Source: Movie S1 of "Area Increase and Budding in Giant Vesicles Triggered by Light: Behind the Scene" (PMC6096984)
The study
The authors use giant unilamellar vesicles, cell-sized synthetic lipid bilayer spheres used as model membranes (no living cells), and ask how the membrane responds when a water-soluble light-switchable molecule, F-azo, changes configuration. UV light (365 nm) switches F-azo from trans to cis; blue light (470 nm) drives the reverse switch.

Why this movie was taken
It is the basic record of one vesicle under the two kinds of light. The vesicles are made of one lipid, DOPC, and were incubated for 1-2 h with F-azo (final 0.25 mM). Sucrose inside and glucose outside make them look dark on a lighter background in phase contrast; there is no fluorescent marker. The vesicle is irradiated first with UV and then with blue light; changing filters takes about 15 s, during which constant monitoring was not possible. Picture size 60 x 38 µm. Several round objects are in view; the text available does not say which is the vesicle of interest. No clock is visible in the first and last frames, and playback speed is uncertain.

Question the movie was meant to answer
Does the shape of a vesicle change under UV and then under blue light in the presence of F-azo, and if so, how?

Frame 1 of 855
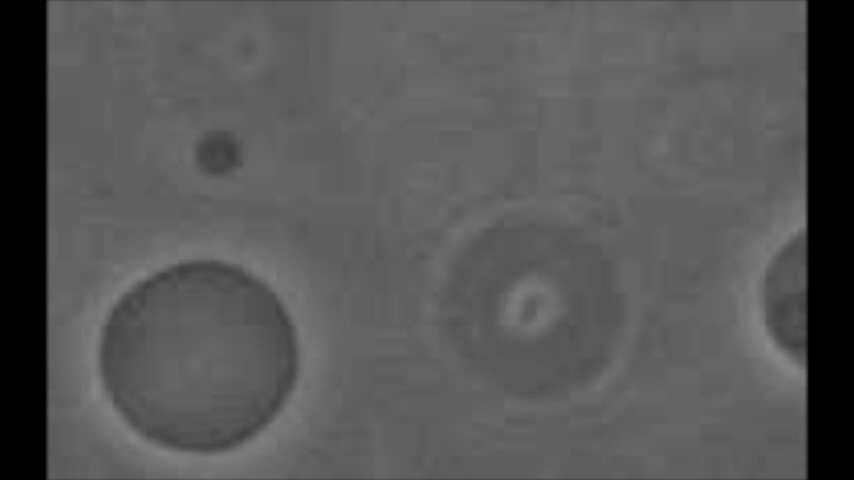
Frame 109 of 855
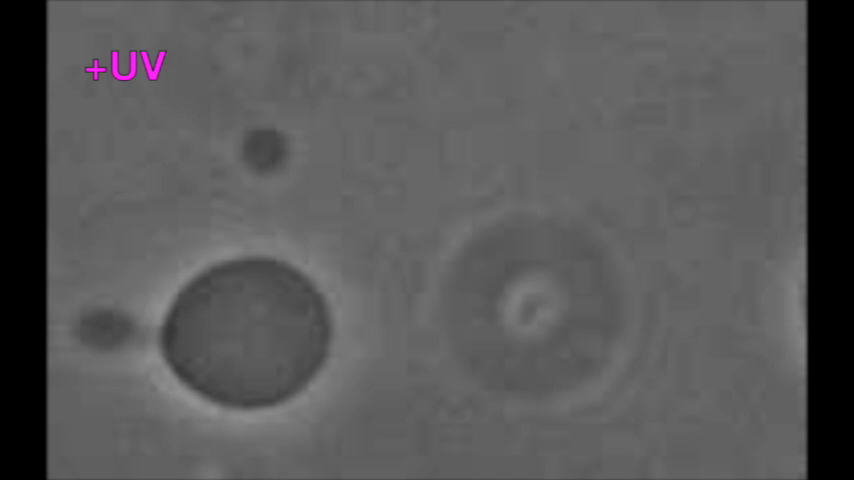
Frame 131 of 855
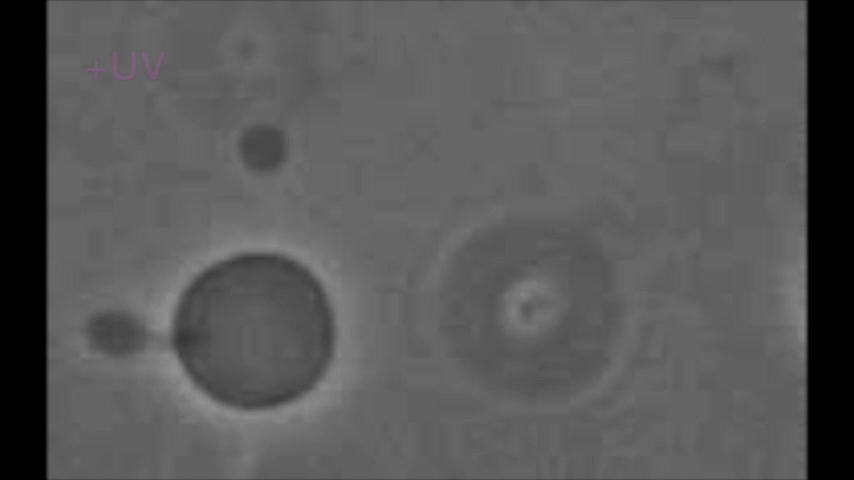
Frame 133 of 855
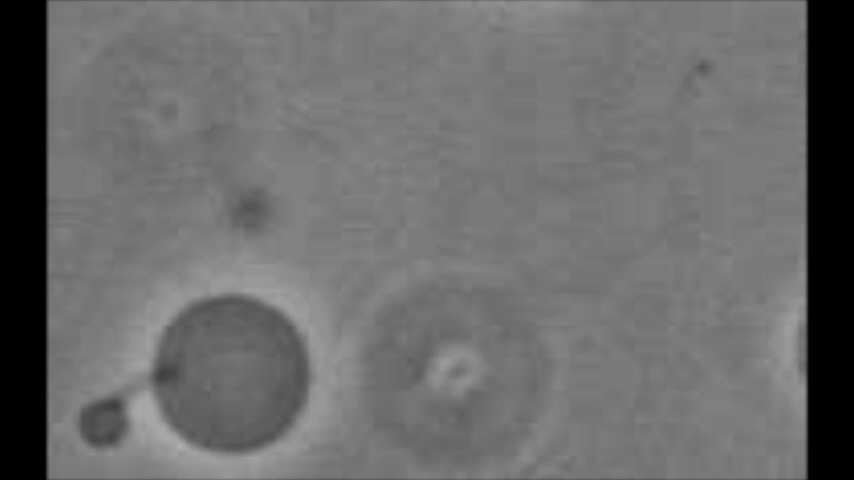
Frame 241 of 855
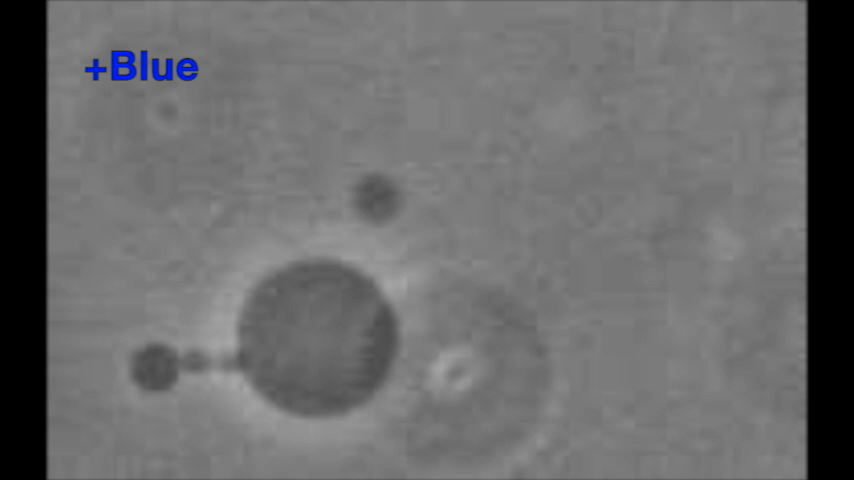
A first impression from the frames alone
The whole shape cycle may need only a few hundredths of a percent difference between leaflet areas. Seen: circle, body with beads and bud, body with one bud, capsule, circle. Using approximate sizes (spheres of radius 6.2, 1.6 and 1.6 µm; spheres of 6.2 and 2.1 µm; capsule 20 by 9 µm; assumed disc 15 by 9.5 µm), the integrated mean curvature falls steadily at about 118, 104, 91 and 84 µm, while area and volume stay near 550 µm² and 1050 µm³. For leaflets a few nanometres apart, this total change equals roughly 0.2 µm² of leaflet area difference, about 0.03-0.04 percent. Inference: the vesicle may be a very sensitive amplifier of tiny asymmetry in F-azo, so no large membrane expansion is required. The same sensitivity means slight heating, lipid flip or F-azo desorption could also drive it, making controls essential.

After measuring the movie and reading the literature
Vesicle bud retracts without losing surface area
In the one vesicle filmed, the bud is drawn back with little detectable change in the ratio of volume to surface area, and the geometry corresponds to only a few hundredths of a percent difference between the two membrane layers, as standard membrane theory expects; what causes that difference was not tested.

This rests on one vesicle in one movie; height was never recorded, so the disc's thickness, and hence its area, is inferred.

A giant vesicle pushes out a bud under UV and takes it back under blue light. The first reader proposed that the cycle needs only a few hundredths of a percent difference between the membrane's two layers, with area and volume fixed. I traced outlines and rebuilt the shapes as solids of revolution.

Seen: in every usable blue-light window from frame 133 to 690 (frames 251-396 excluded), reduced volume, which cancels most edge error, stays at 0.859-0.883. At constant volume that is an area change of about -0.5 to +1.3%. Integrated mean curvature falls from about 111 to 88 µm. Against the reader, it does not fall steadily: it is flat until about frame 445, with a slight early rise, then drops. Also against: raw area and volume wander together (A 505-547 µm² over all stages), and the UV stage has slightly higher reduced volume (0.88-0.89) than late blue (0.866), a mismatch I cannot assign to focus with certainty.

The conversion is correct: 0.025-0.054%. But this is geometry, true of any thin bilayer making these shapes. The driving mismatch in the paper's elastic model is nearer 0.08-0.09%, under stated assumptions. Untested is its cause: F-azo asymmetry, adsorbed or depleted solutes, or flip-flop would look the same. Heating is disfavoured by the paper's own control.

Inferred: the round vesicle at both ends is not a sphere. Its outline would enclose 1780-1860 µm³ against about 1020. With volume conserved it is an oblate about 8 µm thick, reduced volume about 0.90, at most 0.94. Its paler interior is weak support only, since a neighbour of constant size also brightened. The paper calls it quasi-spherical.

This does not refute the paper's 4-5% area increase, which comes from other vesicles and another assay; 0-5% remains possible here between disc and capsule, or during the unrecorded filter change. It shows that this vesicle's bud retraction did not need a loss of that size between frames 133 and 690.

Much is known. The source gives the theory; a review states that small leaflet differences cause large shape changes; a later azo-lipid paper warns that round vesicles may be flattened oblates. What is left is a quantitative track of one vesicle, not found in the papers I opened. Side-on or confocal imaging of several vesicles through the cycle would decide it.

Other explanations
1. Area growth under UV and loss under blue drives the cycle. For: electrodeformation, 4.3-4.8% on 30 vesicles per concentration; disc-capsule stage here allows 0-5%. Against: a 4.3% loss between frames 133 and 690 would take v from about 0.87 to 0.93; it stayed 0.859-0.883. As main driver of bud retraction 0.15; as a contributor near the disc 0.5.
2. Area change finished before recording of blue resumed (15 s filter gap) or before the bud opened. Not excluded; UV stage v is 1-2% in area terms from late blue, in the opposite direction to expansion. 0.2.
3. The end circle is a true sphere with changed volume. Needs about 75-83% more volume, quickly reversed; neighbours keep size under blue (R 6.35-6.7 and 3.1-3.3 µm) and a small one under UV (1.76-1.87 µm). <0.03.
4. Tilt, focus or edge error hides a 2-3% area change. 0.15; focus did change at frame 133.
5. Heating or UV damage. Paper's no-F-azo vesicle and no temperature change. <0.05.

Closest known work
Nearest: PMC6096984 (source, opened): same vesicle, same elasticity theory and neck-based curvature 1/(2.4-2.8) µm. Left as new: the area, volume and IM track of bud retraction, the 0.025-0.054% figure for it, and the bound that the round shape is not a sphere.
PMC9224789 (review, opened): says a small difference in particle number or cross-section between layers often causes significant shape changes. So the principle of the finding is already known; no number for this system.
PMC10625111 (opened): azo-PC vesicles bud and re-adsorb buds in light; warns that a round outline may be a gravity-flattened oblate. So the oblate caveat is also known, for another photoswitch.
PMC4394477 (opened): leaflet area asymmetry and organelle shape; different system.
PMC8306738 (not opened; abstract opening): GUV budding and preferred area difference.
Memory only, not found in searches: 1990s work on extreme sensitivity of giant vesicles to about 0.1% asymmetry.

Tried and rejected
Thresholds of minus 14 and minus 20 broke some contours. Rotating the outline after about frame 700 gives false volume growth (1370 µm³ at 751), since the shape is no longer axisymmetric; dropped. Frames with merged (several in 309-389) or wrong fragments (253, 493, 533) dropped by a rule on bud size and gap, which could bias the budded averages. Interior grey level as a thickness gauge: demoted, because a neighbour of constant size also brightened. The κ'/κ=0 rows and the κ'/κ=2 conversion in a check are not used. Searches for the classic sensitivity papers returned none.

